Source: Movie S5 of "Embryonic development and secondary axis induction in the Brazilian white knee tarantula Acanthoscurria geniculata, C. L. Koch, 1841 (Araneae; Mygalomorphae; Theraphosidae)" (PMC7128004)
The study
The author describes tarantula development using live and fixed embryos. This movie shows a second theraphosid species, Brachypelma albopilosum. In early spider eggs, nuclei with surrounding cytoplasm (cleavage energids) divide inside the yolky egg, while the surface cortex is divided into polygonal fields. Earlier work reports that cytoplasmic strands connect energids to these fields.

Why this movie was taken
It is a magnified view of the central region of Movie S4, a top view of an untreated egg around the contraction phase, in transmitted light with no fluorescent marker. In Movie S4, small black spots within cortical fields are strand attachment points. Some fragile fields were damaged during handling, allowing a view below the cortex; the bright gap here is probably such a place, though it is not labelled. Single panel; the sequence loops twice, so the clock jumps back. The printed clock reads 1845 min in the first frame and 1950 min in the last usable one. Room temperature, about 25 °C; frame interval and scale not given.

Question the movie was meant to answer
What can be seen below the cortex, and how do energids and their connections to the cortex behave over time?

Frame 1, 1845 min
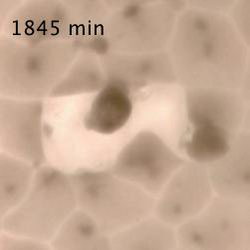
A tarantula egg at this stage is a large yolk mass in which cleavage energids, each a nucleus wrapped in its own cytoplasm, divide without yet forming a conventional cell layer. The surface cortex is already partitioned into polygonal fields, here roughly 200 µm across. Earlier work reports that cytoplasmic strands tie energids to these fields, which would give each nucleus a physical link to its own patch of surface, and perhaps a route or guide toward it. The movie tests that arrangement by looking past the cortex as time passes.

At 1845 min the cortex is a mosaic of fields meeting at thin, pale borders, and many fields carry a small dense spot, the strand attachment point. A few have two, possibly because the energid below has divided, though one frame cannot show that. In the centre some fields have retracted, probably after handling damage, so the interior lies open. A dense body about 130 µm wide hangs into this gap, tapering toward the intact cortex. The paper's wider view of this egg shows it forming much earlier, as damaged fields pull away from their borders and round up, so it is probably retracted cortical material, not an energid. The dense body at the gap's far edge has the same origin. The broader, fainter wedge between them is a field still joined to the cortex and drawn in from its neighbours.

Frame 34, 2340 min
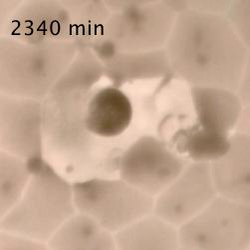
Over about eight hours the cortex largely keeps its organisation: away from the gap, the fields hold their borders and most retain their dense spots, as expected if strand attachments are long-lived. One spot has become elongated, and another beside the gap has faded, so the links or the material beneath them may still be remodelling.

The central body stays dark and undivided. Its taper toward the cortex pulls free by about 1965 min, a clear space opens, and its lower shoulder fades more slowly as it becomes nearly spherical. Rounding of retracted cortical material under surface tension explains this; fine processes still link it to the cortical edge, so it is not fully detached. The neighbouring body flattens while translucent, bleb-like outlines emerge beside it, suggesting leakage or breakdown.

From about 2265–2295 min a thin dark streak extends inward from a field junction at the gap's edge. It could be a strand linking cortex to something below, or a fold.

From about 2010–2085 min, hazy material spreads across one side of the opening, probably cytoplasm or yolk moving below. A round dark body appears abruptly at the gap's corner between 2025 and 2040 min, faster than the cortex moves, so it is probably loose. The hole has not closed.

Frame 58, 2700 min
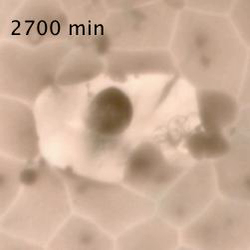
Material beneath the damaged cortex is now moving as a coherent body. The haze gathers between 2400 and 2460 min into a soft-edged, rounded mass, then shifts from about 2580 min until it partly overlaps the central sphere, while the sphere itself barely moves. The overlap and blurred outline put the mass at a different depth, probably deeper. This favours subsurface cytoplasm or yolk over a thin cover. It could be an energid with its cytoplasm, but no nucleus or division is visible, and bulk yolk flow would look similar.

The streak from the gap's edge roughly doubles in length, reaching well into the opening while its cortical end stays at the same junction. A strand being drawn out, or coming into focus, would look like this.

The cortex beside the gap also remodels, most clearly after 2580 min. One field narrows into a lens, the wedge condenses from a broad dome to a compact core, the lower margin advances to meet a small spot, and the loose round body shifts slightly away from the opening. Uneven cortical tension, perhaps early contraction, could do this, as could damaged fields rounding up. The gap changes shape without closing. Beside the flattened body, the blebs spread into a foamy cluster, consistent with continuing breakdown, whereas distant fields keep their borders.

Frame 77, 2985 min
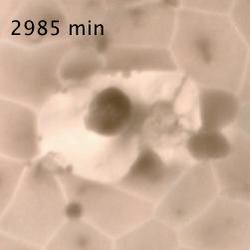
Subsurface material keeps moving while the central sphere stays in place. The soft mass leaves one side of the sphere by about 2895 min and emerges on the opposite side by 2940 min, spreading toward the foamy cluster by 2985 min. This fits passage beneath the sphere, and suggests flow or an energid moving under a fixed body; no nucleus or division is visible to decide. The sphere develops a small blunt corner, so it is not a perfectly passive droplet, though damage could cause this too.

A dark streak running inward from the gap's edge narrows and swings; it could be a strand under tension or a fold. In a nearby intact field, two spots join into one elongated streak, weakening my suggestion that paired spots reflect division.

Breakdown continues: the foamy cluster condenses into a granular mass, and new blebs form at the opposite margin. Beside them, the round body leaves the gap's corner after 2940 min and glides across intact fields, covering about 120 µm between 2955 and 2970 min. It can be followed from frame to frame while the field borders it crosses stay still, so it is a loose body and not a strand attachment.

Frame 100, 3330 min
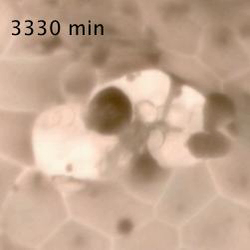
The cortex is now being pulled toward the gap as contraction gets under way. From about 3165 min, and faster after 3210 min, the fields on one side slide inward at roughly 0.6 µm/min, flatten and darken, and new fields with crowded dense spots follow them. The sphere and the fields opposite barely move, so the egg is not simply drifting; the paper's wider view shows cortex converging on this region from several sides.

The elongated spot in the adjoining field travels with this movement and reaches the base of the dark streak by about 3225 min. The streak thickens and now spans from cortex to subsurface material. That junction with an attachment spot favours a cytoplasmic strand over a fold, and the paper's description of the wider view says damaged fields expose such strands, but a folded cortical edge could contribute to the thickening.

Below, the soft mass darkens, then opens by 3330 min into branches around clear, rounded compartments. This could be an energid with radiating strands, a cytoplasmic network between yolk or vacuoles, or continued breakdown; no nucleus or division is visible. The sphere keeps its shape and place. The round body crosses fields without their borders, including a leap of about 60 µm between 3180 and 3210 min, so it is not carried by the cortex.

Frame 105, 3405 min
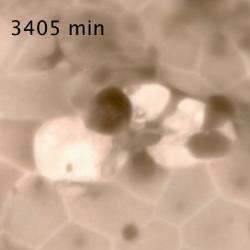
The cortex keeps contracting toward the gap, advancing steadily on one side until its edge meets or overlaps the top of the sphere. The sphere and the field junctions opposite barely move, so the opening narrows from one side. This looks more like regional contraction than healing, since no new cortex is seen forming across the gap.

The probable strand shortens and broadens as its cortical end moves inward, yet it does not buckle. It could be shortening actively or taking up slack elastically; a compressed fold remains possible. In the advancing cortex, a dark line comes to link two dense spots and another spot draws out into a tapered shape, suggesting directional tension or folding.

Beneath, the clear compartments collapse: one crumples into small vesicles, while the other is lost by 3390 min as dense material gathers there. They were therefore short-lived vesicles, probably deflating or being squeezed, but a thin arm of the branched material outlasts them, so cytoplasmic threads may run between them. No energid division is visible.

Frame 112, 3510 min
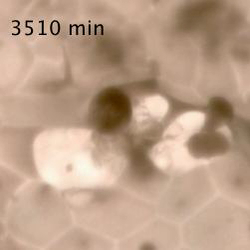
The cortex keeps moving across the opening, but the compression is no longer strictly one-sided. The contracting side still advances steadily, carrying its tapered and line-linked spots inward and leaving the smaller clear area beside the sphere visibly reduced. On part of the opposite side, the gap's edge and nearby borders now retreat the same way, so some of this is shared cortical displacement. More distant junctions and the sphere hold still, which argues against drift of the whole egg. Blurred dense masses come into view under the advancing fields. In the paper's wider view similar star-shaped masses appear under contracted cortex over much of the egg at this time, so these are probably energids.

The probable strand widens into a short bridge between the advancing cortex and the dense material below, and can no longer be told from them by 3510 min. Separately, the field next to the gap compacts into a rounded, dark knob above the flattened body. Beneath, a briefly rounded dense mass loses definition after 3465 min, while granular material spreads below the sphere and vesicles multiply. Breakdown or squeezed cytoplasm explains this better than division. The loose round body moves mainly between 3465 and 3495 min, farther than its surrounding borders.

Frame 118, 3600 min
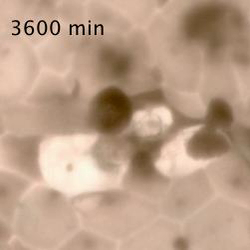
The cortex keeps contracting toward the opening, carrying its fields and blurred dense masses inward, while the sphere hardly moves. The direction begins to turn: the first contracting side slows, and fields on the neighbouring flank start to move in sideways, so some borders opposite are displaced too while the more distant ones hold. One advancing field now bulges into the gap with a rounded margin, and the smaller clear area shrinks. The large clear area is mostly displaced, since its near and far edges shift the same way. This supports regional cortical movement over closure by new cortex.

The compacted field forming the dark knob closes toward the flattened body beneath it, with a narrowing neck between them, as expected if damaged fields keep shrinking; the advancing cortex could also push it there. In the contracting cortex, the long tapered spot shortens into a small hook, so its stretched shape was transient, through relaxation or refolding.

Beneath the sphere, diffuse vesicular material gathers into a rounded body, and a ring-like vesicle forms in the smaller clear area, consistent with crowding or breakdown. The loose round body crosses about 100 µm, far more than nearby borders. No division is visible.

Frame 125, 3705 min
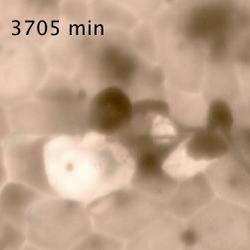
The contraction has changed direction. The fields that led it almost halt, while those on the neighbouring flank now slide sideways by about 30–45 µm, carrying their junctions past a sphere that still does not move. Junctions farther along that margin stay put, so this is local compression, not drift of the egg; contraction is probably arriving from a second side. The hooked spot rounds up into a compact dot as its field approaches the sphere, suggesting that its stretched shape reflected temporary folding or tension.

Below the surface, material is redistributing. The vesicular body in the large clear area thins, reopening clear space up to the sphere, so the crowding I described earlier was reversible; dispersal or movement to another depth would explain it. The smaller clear area first spreads toward the sphere, then loses that side abruptly between 3675 and 3690 min as hazy material covers it. That is much faster than the cortical creep, so a vesicle collapse or a sudden shift of cytoplasm is likelier than slow closure.

The dense body between the clear areas travels with the cortex but neither divides nor shows a nucleus. It can be traced back to the retracting wedge, so it is probably cortical material.

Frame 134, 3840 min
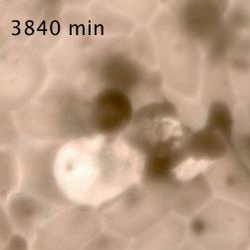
The cortex keeps contracting, with fields on the trailing side still moving past a sphere that stays in place. Their borders, dense patches and the near edge of the large clear area advance together, while junctions beyond the dense knob barely shift, so compression is still local.

The strongest change is the filling of the smaller clear area. Its open patch is broken up progressively by granular, probably vesicular material, and is a thin mottled remnant by 3840 min. The cap beside the sphere thickens into a crescent, and the dense body below darkens and enlarges. Gathering or folding of cytoplasm under compression would explain this; a rise into focus could exaggerate it. The dense body's displacement also narrows the farther clear area, without division.

From about 3795 min a short stalk appears beneath the sphere, reaching into the large clear area. It could be a thread of cytoplasm or overlapping debris; it is too faint to revive the energid reading.

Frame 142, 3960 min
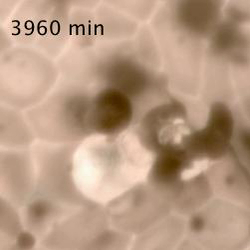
The contracting cortex is now sliding past material it does not carry. The large clear area's trailing edge advances about 50 µm with its field borders and dense spots, while a small dark spot inside that area stays put and is almost hidden at the edge by 3960 min. That spot, like the sphere, must be held by something other than the cortex, either deeper yolk or the egg envelope. The leading edge moves less than half as far, so the area now narrows instead of mainly being displaced.

Compression also gathers dense material. The blurred patch beside the sphere becomes more compact as it moves in, and the knob and adjoining lobe blend into one bean-shaped mass. From about 3885 min the mottled remnant shows a rounded, vesicle-like compartment that persists, so filling there was not a simple loss of structure.

Farther from the gap, a dense mass with a tail resolves into two bodies. These are probably energids, since the paper's wider view shows similar rounded masses settling beneath fields across the egg, and a neighbouring mass also resolves into two by about 3840 min. Energid division would explain this, but so could two overlapping energids compacting apart; no nuclei are visible.

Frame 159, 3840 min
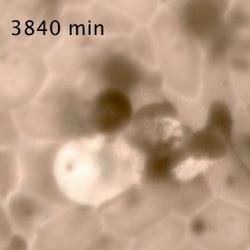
The new biology here is the hour from 3960 to 4020 min, the last time point before the clock counts down. After that the same events play backward, so the large cortical withdrawal seen next is not recovery.

Before the reversal, contraction is no longer shared evenly. The dense crescent and the body below it keep moving away from the stationary sphere, squeezing the farther clear area to a sliver. The trailing edge of the large clear area stops by about 3975 min and then backs off by about 10 µm, with its field border moving the same way, so the dark spot it had covered shows again at the rim by 4020 min. This small recoil is real, and suggests that tension is easing at the trailing side, perhaps as contraction shifts elsewhere; an hour is too short to show that it is ending. The area also widens slightly on its leading side, where a thin, curved outline appears next to the crescent, probably a vesicle or stretched membrane.

The crescent wraps further around the mottled remnant, whose rounded compartment becomes less distinct. The two distant bodies remain separate, each compact and rounded, as energids would be, though no nuclei are visible.

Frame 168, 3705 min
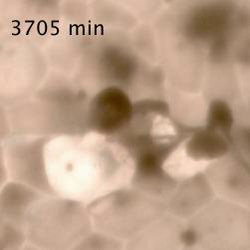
No new biology occurs here: the clock counts down from 3840 to 3705 min, so the egg's apparent recovery, with its cortex withdrawing and the smaller clear area reopening, is the earlier contraction played backward. The notes below follow true time.

This second view refines two points. A small dark spot within the large clear area is already stationary from 3705 min, while the trailing cortical edge advances toward it. This supports my view that the cortex slides past material it does not carry, and shows the slippage predates 3840 min. The smaller clear area also does not simply break up into granules: haze beside the sphere takes on a rounded, translucent outline by about 3750–3780 min, as the open patch beside it becomes narrow and ragged. A swelling vesicle or cytoplasm squeezed beneath the cortex could do this, so the rounded compartment I dated to 3885 min may have had an earlier precursor. The sphere stays put, and no energid division is visible.

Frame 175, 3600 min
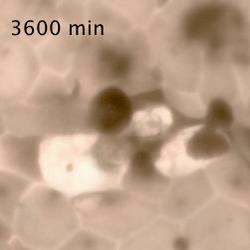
No new biology occurs here: the clock runs from 3705 back to 3600 min, so the cortex's apparent withdrawal is the earlier contraction reversed. What follows is in true time.

This second view extends the slippage back to 3600 min: the small dark spot in the large clear area is already stationary, like the sphere, while the trailing cortical edge creeps toward it. The farther clear area is also narrowing already, because the dense body advances while the knob beyond it barely moves.

The vesicular material under the sphere starts as a fairly discrete, rounded body and fades gradually, leaving a faint core by 3705 min. Dispersal or sinking of that body fits better than clearance of loose granules. The smaller clear area's extension toward the sphere looks wrinkled at 3675 min, just before it disappears by 3690, which favours a crumpling membrane or vesicle collapse over slow closure. No energid division is visible.

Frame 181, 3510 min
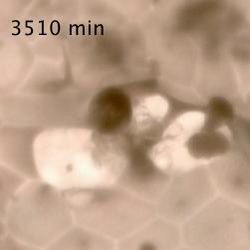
No new biology occurs here: the clock runs from 3600 back to 3510 min, replaying the contraction in reverse. In true time, the small dark spot in the large clear area already holds still beside the equally fixed sphere from 3510 min, while that area's borders creep with the cortex. The slippage between the cortex and these fixed bodies therefore starts at least this early.

The vesicular material beneath the sphere begins broad and diffuse and gathers into a rounded body by 3600 min, so this is compaction more than spread. In the farther clear area, fine internal lines and a notched margin smooth out by about 3555 min; merging vesicles or an unfolding membrane could explain this. The smaller clear area's granular side becomes more translucent as its open lobe narrows.

The loose round spot covers about 100 µm in two main steps, mostly across the direction of the first cortical advance, so contraction alone probably does not carry it. No energid division is visible.

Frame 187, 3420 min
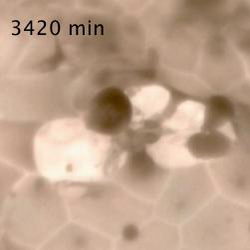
No new biology occurs here: the clock runs from 3510 back to 3420 min, so the opening that seems to widen is cortical contraction reversed. In true time, the small dark spot and the sphere already hold still from 3420 min while cortical edges move past, extending the slippage back further.

The dense material beside the sphere starts irregular and lobed, rounds into a sharp-edged body by about 3450–3465 min, then blurs into granules. An energid surfacing briefly is possible, but it shows no nucleus or division; a droplet that rounds and then disperses or sinks fits as well.

A thin partition crosses the farther clear area at 3420 min and recedes to a notch by 3510, so that notch is probably its remnant, as expected of a retracting thread or ruptured membrane. The loose round spot barely moves until 3465 min, shifts mainly by 3495, then nearly stops. This stepwise motion suggests release or a local push rather than steady carriage by the cortex.

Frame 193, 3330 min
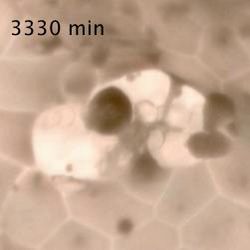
No new biology occurs here: the clock runs from 3420 back to 3330 min, so the apparent reopening and vesicle inflation are contraction and collapse reversed. In true time, the compartment beside the sphere collapses in stages: its domed outline sinks and wrinkles by 3360–3375 min, then breaks into small vesicles by 3390. Gradual deflation or squeezing fits better than a single burst.

One thin arm of the branched material outlasts both compartments and probably becomes the partition seen at 3420 min. Cytoplasmic threads and short-lived vesicles therefore probably coexisted.

The small dark spot in the large clear area and the sphere already hold still from 3330 min, while a granule cluster under the advancing margin travels with it, probably attached to cortex. The loose round spot shifts mostly between 3330 and 3345 min, then nearly stops, again moving stepwise. No energid division is visible.

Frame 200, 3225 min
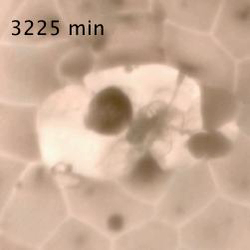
No new biology occurs here: the clock runs from 3330 back to 3225 min. In true time, the clear compartments seem to arise at least partly from the dense mass itself. It puts out a rounded, dense lobe by about 3255 min, which becomes translucent and ring-filled from 3270 and opens into a vesicle by 3330. The paired lobes briefly resemble a dividing energid, but one clears within about an hour, so vesiculation or breakdown is likelier.

The probable strand is still a thin taper at 3225 min and gains a side lobe at its cortical end by 3270, as cortex slides onto it, so part of its thickening is probably cortical material. An adjoining field darkens over the same period, consistent with compaction; it is this field, not the strand, that forms the dense knob.

The fixed dark spot sits on the rim of a marginal vesicle that then shrinks away and leaves it exposed in the same place, so vesicle and cortical margin move past a body they do not carry. The loose spot again makes a small step, mainly between 3225 and 3240 min.

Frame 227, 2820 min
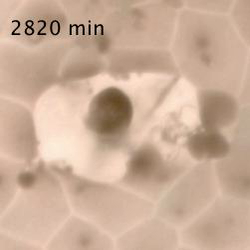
No new biology occurs here: the clock runs from 3225 back to 2820 min. In true time, the soft mass slides out from beneath the fixed sphere and reaches the foamy cluster by about 3030 min. A clear vesicle already lies in that cluster at 2880, before the mass arrives, and a ringed one sits at the mass's end by 3030–3090. Later compartments may therefore include overlapped or incorporated foam.

The probable strand keeps its cortical end in place while its inner part swings away from the sphere. It thins almost to invisibility by 3150, then thickens by 3225. Stretching by moving material could do this, though a change of depth could too.

The paired spots merge before the main cortical slide, and their streak reaches the strand's base by about 3225. A lens-shaped field beside the gap rounds into an oval, probably as lateral tension falls. The loose spot rests near its original place until 2955, leaps about 120 µm by 2970, slows, and then leaps about 60 µm more between 3180 and 3210, while the borders it crosses hold still. No energid division is visible.

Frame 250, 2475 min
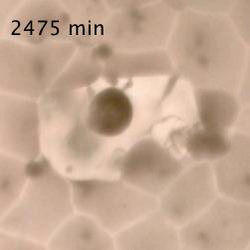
No new biology occurs here: the clock runs from 2820 back to 2475 min. In true time, the soft mass sits beside the sphere until about 2535 min, stretches toward it by 2595, then slips underneath from 2640. Haze elsewhere in that clear area fades over the same period, so one subsurface flow may draw both along; sinking is possible.

A small spot inside the clear area stays fixed while the cortical margin reaches it by about 2595–2640 min. It is the same fixed spot I followed later, since it keeps its place against the margin throughout. It therefore shows slippage between the cortex and a body it does not carry this early.

Fine processes between the sphere and the cortical edge retract or break up between 2535 and 2640 min, so its last links to the cortex are lost then. One field's dense spot fades after 2595 min, and the lobe beside the foam condenses from a broad dome to a compact core, perhaps by contraction. The probable strand extends farther inward, consistent with stretching. No energid division is visible.

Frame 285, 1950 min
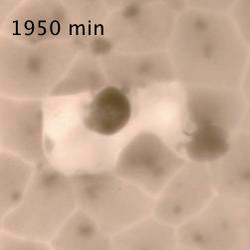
No new biology occurs here: the clock runs from 2475 back to 1950 min. In true time, the soft mass begins as haze at the cortical margin beside the sphere by 2040 min, curves around a clear pocket by 2130, then spreads inward before gathering below the sphere by 2475. Cytoplasm or yolk entering from beneath, or leaking out of, that margin fits this better than a static cover.

The probable strand is not evident until about 2265–2295 min, then lengthens from the cortical edge. It may have been newly drawn out or come into focus, so it is weak evidence for a pre-existing energid link.

An elongated body drifting along the gap's edge fades at 2085 min, and the small fixed spot appears a short way ahead of it by 2100 and then stays put, so the drifting body probably settled there. The loose round spot is absent at 2025 min and present at 2040, so it arrives in a single step. The sphere's shoulder fades gradually until about 2385 min. No energid division is visible.

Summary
A tarantula egg at this stage is a yolk mass in which energids lie under a cortex divided into fields; earlier work links the two by cytoplasmic strands. At 1845 min most intact fields carry a dense attachment spot, and a gap left by damaged fields exposes the interior. The dense bodies hanging in it are probably retracted cortical material: the paper's wider view shows the central one forming from damaged fields long before. Until about 3165 min the distant cortex is largely stable. The central body rounds up by about 2385 min, and soft material gathers, then passes beneath it (2640–2940 min). A probable strand, evident from about 2265–2295 min, extends inward.

From 3165 min, and faster after 3210, cortex on one side slides toward the gap at roughly 0.6 µm/min, part of a contraction that converges from several sides. After about 3600 min this side nearly halts and fields on the neighbouring flank move in sideways. The central sphere stays fixed. The strand shortens and broadens, clear vesicles form and collapse (3255–3390 min), and dense material compacts around the shrinking clear areas. By 4020 min the opening is reduced but not closed, and its trailing edge has recoiled by about 10 µm. The clock then counts down, so the later "recovery" is reversed playback.

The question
The movie answers this partly. Below the cortex lie mobile soft material, vesicles and a few thread-like processes, and from about 3420 min blurred dense masses that are probably energids. The dense spots mostly persist before contraction and travel with their fields during it, as attachment points would. The best strand candidate lengthens from about 2295 min, meets an elongated cortical spot by about 3225, and shortens without buckling until it merges with the cortex by about 3510, although folded cortex could look similar. The paper describes such strands as visible through the damaged fields.

No nucleus, clear division or unambiguous strand joining an energid to its field is visible here. Energids under the contracted cortex become compact and rounded, and one mass resolves into two, probably by division. The damage limits what applies to intact eggs.

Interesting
First, cortex slides past a fixed sphere and small dark spot (3405 and 3420 min; the spot is nearly covered by 3960). The motion is clear; the cause is not. The bodies could be anchored in deeper yolk or stuck to the egg envelope. The paper's side view of other eggs, where remnants stay on the envelope as the cortex collapses away, favours the envelope. Optical sectioning with a labelled membrane would show their depth, and gently shifting the envelope would test adhesion.

Second, large dense masses lie under the contracted cortex, and one resolves into two by 3960 min. In the wider view they end as compact, round bodies beneath fields, which favours energids, and a neighbouring mass resolves into two by about 3840. Division is likely but overlapping energids are possible. Live nuclear and membrane labels, or timed fixation with DNA staining, would decide.

Third, a round spot crosses fields in steps, the largest about 120 µm between 2955 and 2970 min, without their borders. It could be a loose body on the surface, or material released from a tether and pushed by local flow. I am fairly confident it is not a fixed attachment. Faster imaging in depth, alongside undamaged eggs, would test this.

